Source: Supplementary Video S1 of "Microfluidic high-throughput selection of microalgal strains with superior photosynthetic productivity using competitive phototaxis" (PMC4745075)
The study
The authors use a transparent PDMS microfluidic device to measure how the swimming green alga Chlamydomonas reinhardtii responds to directional light, and ask whether this response is related to photosynthetic efficiency across conditions and mutant strains.

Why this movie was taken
It introduces the device by viewing wild-type cells (strain CC-125) at single-cell resolution in a microchannel. A green LED stands at each end of the channel; the two are switched on and off alternately, so the light direction changes. The paper gives 70 µmol photons per square metre per second for the green LED. No fluorescent marker is described; the paper's recordings used an inverted microscope with a digital camera. It is one view, opening with a title card, "Photo-Response of Microalgae in Microfluidic Device". The device's channel is 50 µm high and narrows along its length; which part is shown is not stated. No scale, frame interval or switching times are given, and many frames are repeats.

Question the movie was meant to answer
Does the swimming of a single cell change when the light direction is switched, and if so, how and how quickly?

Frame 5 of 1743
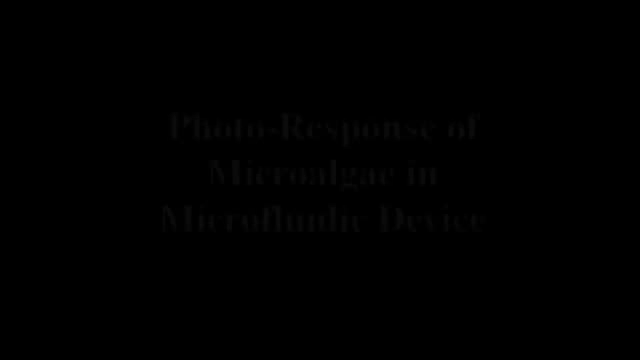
The system is wild-type Chlamydomonas reinhardtii, a single-celled green alga about 10 µm across, in a channel 50 µm high, which leaves a cell room to swim and turn. From other work, each cell pulls itself forward with two flagella beating a breaststroke at roughly 50 Hz, covering about 100 µm per second while rotating about its long axis once or twice a second (PMC7616094, PMC7617974 for the rotation). That rotation sweeps the eyespot, a carotenoid-rich reflector backing channelrhodopsins in the overlying plasma membrane, around like a scanning antenna. A cell off the light axis sees a flickering signal; photocurrents and calcium then change the two flagella unequally, steering it until the flicker fades. Whether it settles toward or away from the light depends on its physiological state, including reactive oxygen species and photosynthetic activity (PMC8309459).

Alternating the two green LEDs should reverse the cue along the channel and test whether a cell reverses too. In three-dimensional tracking of other cells, reorientation takes about a second (PMC7616094), though a sudden light step can also trigger a brief stop or backward swimming.

The cells' current state is unknown: only the faint title card is present, so this frame gives no baseline for swimming or light direction.

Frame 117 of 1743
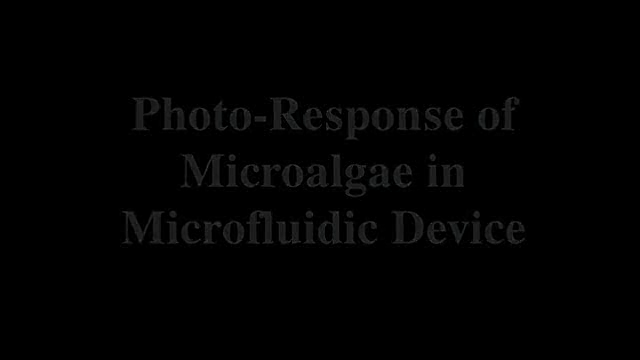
No Chlamydomonas cell has been shown yet: the title card brightens and fades through this whole stretch, so nothing here reports swimming, light direction or the cells' response. The fade is a video edit and should not be read as an LED switching.

The cells' light history before the first recorded view therefore stays unknown, and it matters. In other work, channelrhodopsin photocurrents and the preferred direction of phototaxis both shift with prior illumination and cellular redox state, so cells already adapted to one LED could behave differently from cells fresh from darkness. When cells appear, the useful baseline will be whether their tracks already run along the channel, as expected if they are steering on a lit LED, or point in all directions, as expected without a directional cue. Channel walls could also align the tracks, so a reversal after a switch would be the stronger evidence for phototaxis.

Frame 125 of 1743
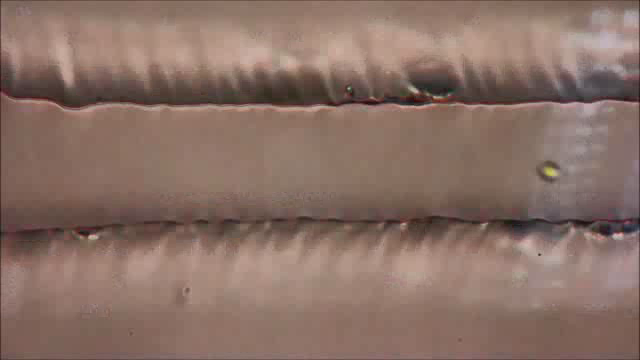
A single Chlamydomonas cell now occupies the channel. Its slightly oval body lies well clear of both side walls, in a passage about five cell-widths across. At that distance, wall contact is not setting its orientation at this instant, though walls could still redirect it later.

Unlabelled contrast comes from the cell body refracting light and from its pigments, chiefly in the large cup-shaped chloroplast. The two flagella and the eyespot are not resolved, so the front of the cell cannot be identified and any unequal beating would have to be inferred from its path.

One position gives neither speed nor direction, and it is unclear which LED is lit, if either. The pale haze beside the cell is not reliable evidence of LED light. The cell may be swimming steadily, turning or pausing, so this is only a starting position.

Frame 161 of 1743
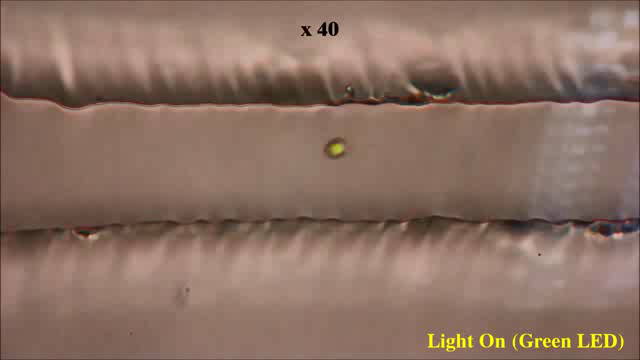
The Chlamydomonas cell is swimming persistently along the channel, away from the end with the pale haze. It advances about ten body lengths at a fairly even 0.3 body lengths per frame while swinging from side to side, and its long axis tilts as it goes. Steady progress with lateral swings could be a helical path, as expected when two flagella pull a body that rotates about its own axis. The largest swing spans about two and a half body lengths, though, so some of it may be a change of heading rather than the helix itself. The cell's centre also alternates between bright and textured, probably because it moves through focus or turns its chloroplast. Drift in a flow could change the advance but would not readily explain the swings.

One full swing takes about 24 frames. A single cycle cannot establish a body-rotation period, so whether it marks the sweep of the eyespot past the light is a guess.

A caption placed toward the haze end reports the green LED on by frame 130, without an arrow. The cell is already heading away by then and shows no stop or reversal around the caption. Without a track from darkness, this heading cannot yet be called phototaxis.

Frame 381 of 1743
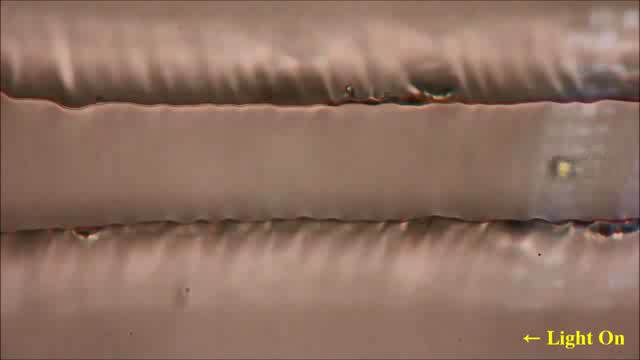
The Chlamydomonas cell now reverses repeatedly along the channel as the LEDs alternate, which makes phototaxis the best explanation. It turns back toward the haze end at about frame 199, away again over 238–256, back at 319, and away once more from 364. A caption for the LED it turns from appears near each turn (196, 247, 322, 370). Every long run goes away from the labelled source, so this is negative phototaxis, if arrows show light travel.

Probably, as the cell rotates, its eyespot detects the new direction and channelrhodopsin currents unbalance the two flagella until it has turned around. Redox state could be setting the avoidance, but nothing here measures it.

The turns at the far end are abrupt, within a few frames. Those near the haze end are slower: the cell lingers for about 15–20 frames, its body rounding up in view, before leaving. The 238–256 turn ends within about a body length of a side wall, so contact could have helped there; the other reversals begin clear of the walls.

Two turns begin six to nine frames before their caption, so the captions cannot mark exact light onset. By frame 381 the cell is already heading away from the haze-end LED again.

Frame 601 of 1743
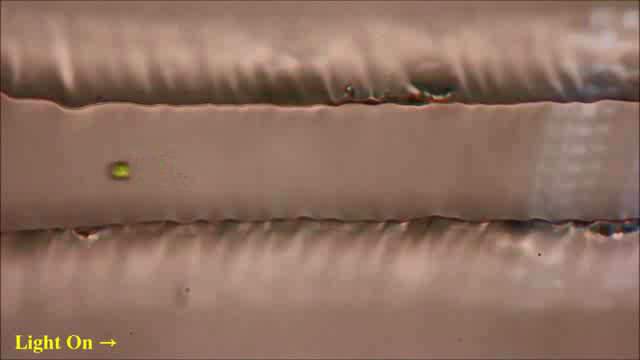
The Chlamydomonas cell keeps reversing in step with the switches, completing two runs away from the haze-end LED with a return between them, so repeated switching has not visibly weakened its negative phototaxis. At the start it is already moving away from the haze end. It turns back at about frame 457, lingers near the haze end over 508–520, and leaves again. Captions vanish mid-run while the cell keeps its heading, so they probably mark switches rather than the whole lit period.

The order of light and turn cannot be read from the captions: the turn at 457 precedes its caption at 463, while at the haze end the stall begins just before the caption at 511. A cell should not anticipate a switch, so captions probably lag the LEDs by a few frames. Each turn nevertheless takes no more than about 12 frames, which suggests that few eyespot sweeps are enough to unbalance the flagella and redirect the cell.

The 457 turn brings the cell within about a body length of a side wall, so contact could have helped there; the other turn is in mid-channel.

The far-end LED is labelled on at 601. The cell has slowed sharply at that end, probably the start of its answer, but its return is not yet visible.

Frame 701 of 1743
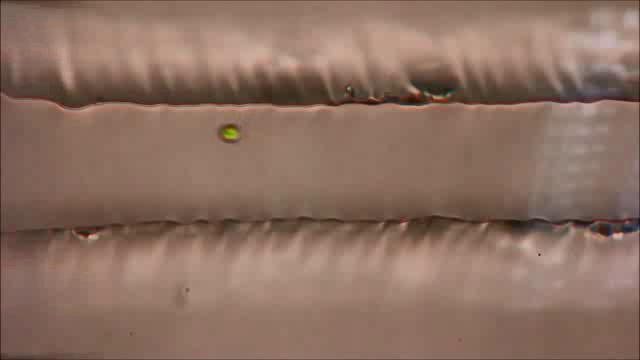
The Chlamydomonas cell completes another switch cycle, answering the far-end LED with a run toward the haze end and the haze-end LED with a run back, so its negative phototaxis persists. It slows at the far end, reaches its limit at about frame 604 and is moving away by 607, a turn of only a few frames around the caption at 601.

The next reversal peaks at about frame 640, with the haze-end caption up by 637. Light and turn are therefore close together, but exact light onset is unresolved. The turn happens about two body lengths off the side wall, so simple rebound is unlikely.

The run toward the haze end is about two and a half times as fast per frame as the return, roughly 0.75 against 0.3 body lengths. The earlier runs show the same kind of difference, which makes uneven playback a poor explanation. A flow toward the haze end, added to steady swimming, would fit; flagellar beating that differs between directions is another possibility. Flow alone could not explain the reversals, since the cell makes headway both ways. The return keeps its lateral swings and tilt, consistent with continued body rotation, and drifts to about one body length from a wall, where contact could affect its next turn.

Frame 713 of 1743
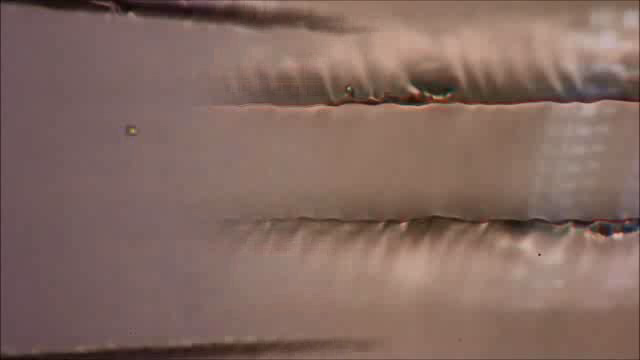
The first view ends with the Chlamydomonas cell still swimming away from the haze-end LED, so its answer to any further switch goes unseen. Between frames 701 and 705 it advances about two body lengths and swings slightly away from the nearby wall. The wall therefore did not trap or visibly turn it, and the shift fits the helical swimming inferred earlier.

A video transition is now uncovering another scene, in which a cell swims along a passage roughly 30 cell-widths across, in the opposite direction. This is not a reversal of the first cell: both are visible at once, and whether they are the same individual is unknown. The new cell looks about half as large, probably because magnification is lower. It covers several body lengths from frame 703 to 711, then shows no displacement by frame 713, perhaps because of a repeated frame rather than a stop.

The wider space should make wall guidance less likely, but with no LED label visible, this heading cannot yet be called phototaxis.

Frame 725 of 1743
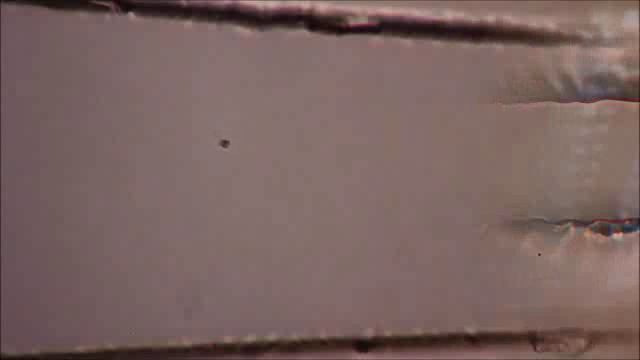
The Chlamydomonas cell in the wider view is swimming steadily along the passage toward its narrower end, covering about nine body lengths in 12 frames. It moves on after frame 713, so the standstill there was most likely a repeated frame rather than a stop; the identical position at frames 723 and 725 can be read the same way. The uneven steps therefore say little about changes in flagellar beating.

The cell keeps its heading with only about one body length of sideways drift, far from both walls, so wall guidance is not holding it on course. Its centre turns from bright to dark after frame 713, probably because it shifts in focus or rotates its chloroplast. Steady flagellar pulling with body rotation would explain such a track, but one smooth run could also include drift in a flow. No LED label has appeared, so whether it is steering by light remains open.

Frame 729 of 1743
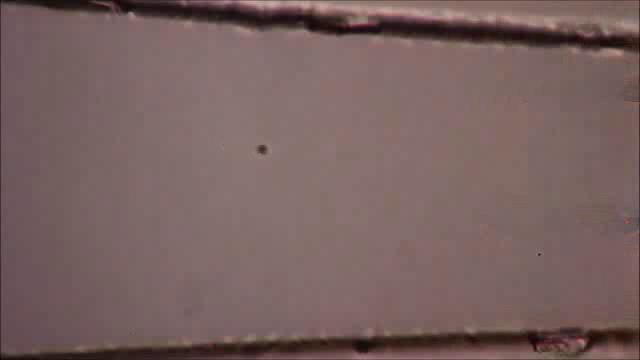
The Chlamydomonas cell keeps swimming toward the narrower end, without a visible turn or stop. It gains about four body lengths in four frames while shifting only about half a body length sideways, still far from both walls. Continued flagellar pulling fits this straight track, and such a small shift could be part of a helical path or a slight change in heading.

More than half of that advance comes in a single frame, so the step is probably uneven playback rather than a burst of faster beating. Over the last 16 frames the cell averages about 0.8 body lengths per frame. For a 10 µm cell swimming at about 100 µm per second, as known from other work, that would mean each frame spans nearly 0.1 s on average, but flow could also add to the advance.

The first view is now almost gone and no LED label is visible, so this run still shows motility, not phototaxis.

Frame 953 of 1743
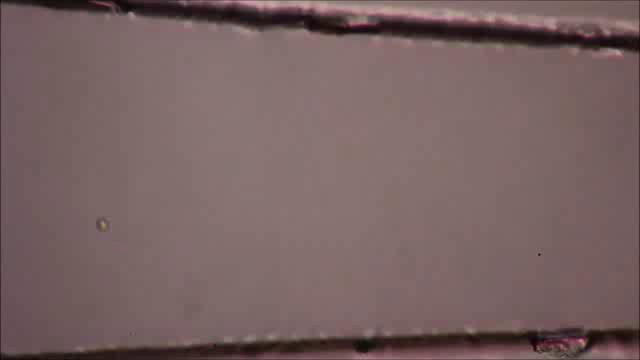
The Chlamydomonas cell now turns back and forth in the wide passage too, each time away from the LED labelled on, which ties these turns to switches at both ends. It turns at about frame 757 with the narrower-end label up by 760, runs to the wide end, turns at 811–814 with the wide-end label up by 814, and runs back. At the narrower end, labelled by 868, it turns over 871–883 and swims away again. This matches the negative phototaxis of the first view; a caption confirms the lower magnification.

The first turn is a sharp step sideways within a few frames. At the second the cell slides about four body lengths across the channel. At the third it moves about six body lengths sideways over some 12 frames while making almost no headway. Probably channelrhodopsin signals unbalance the flagella until the cell has swung through this arc, then steering settles. It stays about three body lengths or more from the side walls, so contact probably does not cause the turns.

Runs cover 0.6–0.7 body lengths per frame, slightly faster toward the narrower end, which argues against a strong flow. By frame 953 the cell is veering sideways near the wide end with a brightened centre, probably entering another turn.

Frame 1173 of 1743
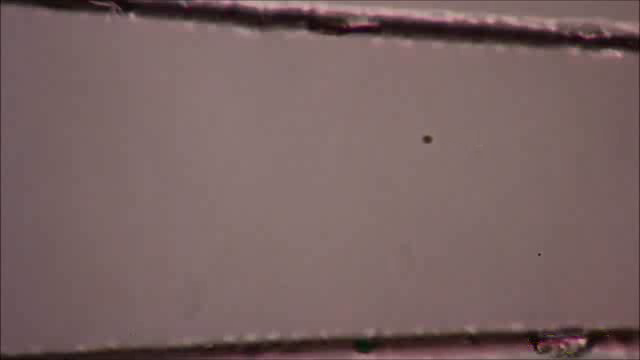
The Chlamydomonas cell makes four further reversals in the wide passage, each away from the LED labelled on. It turns from the wide end at 955–961 (label by 958), from the narrower end at 1021–1027 (label by 1024), from the wide end at 1090–1096 (label by 1096) and from the narrower end at 1147–1153 (label by 1147). Negative phototaxis to both LEDs is therefore consistent here.

Most of these turns are over within about six frames, with the cell beginning to turn at about the time its caption appears. That is too quick and too close to the captions to give a true latency, but it means a few eyespot sweeps at most are enough to redirect the flagella. The first turn is the widest, carrying the cell about ten body lengths across the channel as it swings round, so turns differ in tightness.

The cell becomes faint and blurred after both turns from the wide end, probably because turning also takes it up or down within the 50 µm channel. It still runs on course while out of focus.

Runs toward the narrower end are about a third faster than those away, perhaps from a weak flow. By frame 1173 the cell is some 15 body lengths back toward the wide end.

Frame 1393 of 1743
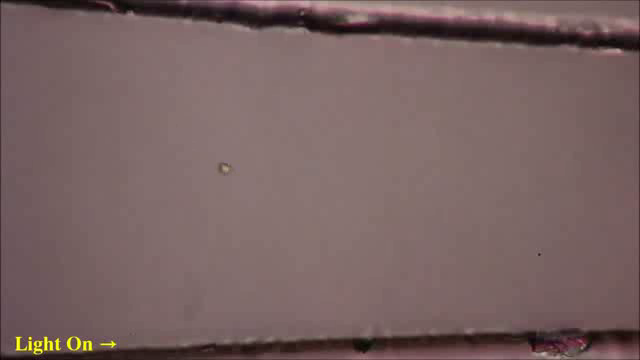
The Chlamydomonas cell keeps its negative phototaxis, but one of its turns is strikingly slow. It reaches the wide end, turns quickly at about frame 1219 as that LED is labelled on, and runs back toward the narrower end. There it slows from about 1267, and after the narrower-end label appears by 1273 it hovers within a few body lengths until about 1327 before swimming away.

During this pause the body blurs, and over 1291–1306 it hardly moves while its focus keeps changing, so the picture is not simply frozen. It then edges about two body lengths toward the lit LED before turning. Probably the cell points partly along the channel's depth, or stops beating effectively, while its eyespot samples the new direction; a photoshock-like stop is another possibility. It is more than ten body lengths from the walls, so contact did not cause the pause. Since the other turn takes a few frames, turning time clearly varies in the same cell.

The cell then runs to the wide end at its usual pace. That LED is labelled on by 1384, and the cell turns over 1384–1387, swinging about four body lengths sideways. By 1393 it is already about four body lengths back from the labelled LED.

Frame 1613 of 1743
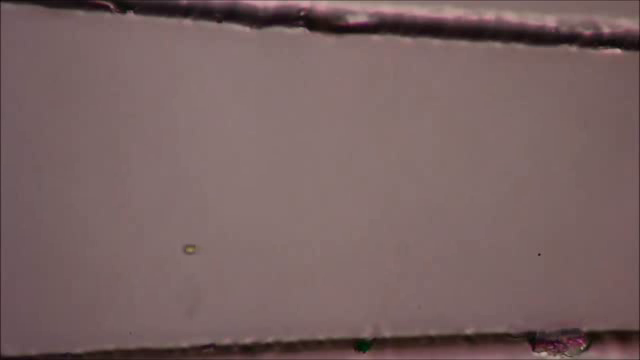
The Chlamydomonas cell keeps its negative phototaxis through three more reversals. It finishes its run from the wide-end LED, turns at 1432–1438 as the narrower-end label appears, turns again at 1495–1504 after the wide-end label at 1492, and once more at 1552–1564 with the narrower-end label up by 1552. Its pace stays at about 0.7–0.8 body lengths per frame in all these runs, so there is no sign of habituation in either steering or speed.

At the wide end the cell slows and drifts about three body lengths sideways before leaving. At the last turn it slides about six body lengths across the channel over 12 frames with almost no headway, then leaves without overshooting far toward the lit LED. Probably the two flagella are unequally active through this arc and regain balance once the cell faces away from the light. By 1613 it has gone more than 30 body lengths from the narrower-end turn.

The sideways steps add up, so each run follows a new line nearer one side wall, as expected if a turn fixes the heading relative to light but not the cell's position across the channel. It stays about six body lengths clear, so the wall does not turn it.

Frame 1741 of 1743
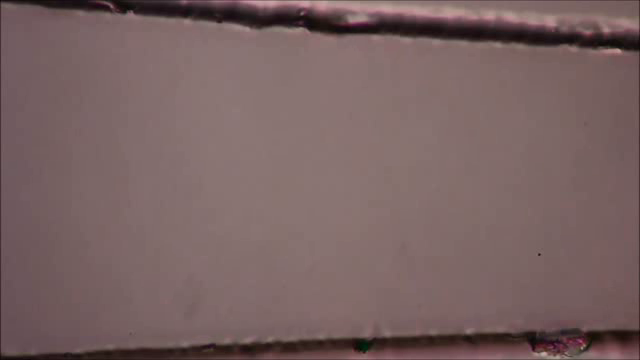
The Chlamydomonas cell completes its last recorded reversal, again by negative phototaxis, but with a clear delay. The wide-end LED is labelled on by frame 1627, yet the cell continues about ten body lengths further toward that LED, fading to a blur, and reaches the edge of the view by about 1639. It reappears in focus there at 1648 and swims back, leaving the view past the narrower end by about 1735.

If the caption marks the light, the cell spent roughly 12–20 frames swimming toward the LED before turning, one of its slowest answers. If each frame spans nearly 0.1 s, as estimated earlier, that is one to two seconds. Its blur suggests it was also moving in depth, so the eyespot may have been badly placed to sample the new beam. The turn itself, at the edge of view and out of focus, is not resolved.

Once turned, it keeps about 0.75 body lengths per frame, the same pace as earlier runs, so it had not tired. The turn takes place several body lengths from the side wall, so rebound is unlikely. The later run passes within about one body length of the wall and then angles off, so the wall may have adjusted its heading there.

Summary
A Chlamydomonas cell pulls itself forward with two flagella. From other work, body rotation sweeps its eyespot past the light, and channelrhodopsin signals unbalance the flagella until the cell is aligned. Flagella and eyespot are not resolved here.

After the title card, one cell swims along the narrow passage from about frame 124, with irregular sideways swings. It reverses eight times by 640 as the LEDs alternate. A second scene, wiped in from about 703, shows a cell (identity unknown) in a wider passage at lower magnification. It reverses 14 times between 757 and 1648 and leaves the view by about 1735.

All 22 reversals are paired with a caption for the LED the cell then swims away from, so both views show negative phototaxis, if arrows show light travel. Most turns occur clear of the side walls; those at 238–256 and 457 come within about a body length. Runs toward the haze end are two to two and a half times faster in the narrow view, which a flow would fit. In the wide view, runs toward the narrower end are only about a quarter faster.

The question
Largely answered for whether and how; only bounded for how quickly. The cell reverses along the channel at every labelled switch and keeps its heading until about the next one, though the captions are irregularly spaced (36 to 111 frames apart).

In 18 of 22 cases the turning point falls within about six frames of the caption, and many turns are over in 3–12 frames. The clear exceptions are a hover of about 50–60 frames (1267–1327) and a run of 12–20 frames toward the lit LED (1627–1648). At nearly 0.1 s per frame, an estimate resting on an assumed swimming speed, quick turns take a second or less, near the 0.96 ± 0.36 s measured in other cells (PMC7616094). True latency stays unresolved: at least three turns (238, 364, 457) begin six to nine frames before their caption, so captions do not mark exact light onset and could have been placed by hand. With one or two cells and no dark or constant-light control, the movie demonstrates the response without measuring its latency.

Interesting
Avoidance at moderate light: the cell consistently swims away from each LED. The direction is fairly certain; the cause is a guess. In other work scavengers of reactive oxygen species favour negative phototaxis and oxidants positive (PMC8309459), so an oxidant should flip the runs. Test this alongside prior light, intensity and the photosynthesis inhibitor DCMU.

Uneven turns in the same cell: some are sharp, some slide three to ten body lengths across the channel, and two are much delayed (1267–1327, 1627–1648). In both delays the cell is out of focus, so heading in depth, or the eyespot's phase at the switch, might set the delay. Confidence is moderate for the variation, low for its cause. Test with LED-synchronised high-speed imaging in three dimensions, and with eyespot mutants.

Little habituation: the cell still reverses at the last switch, and its run speed does not fall. Elsewhere, phototactic sensitivity roughly halves over repeated light cycles (PMC5471259), so weaker steering could be hidden here. Test with longer switching series across many cells, measuring latency and alignment.

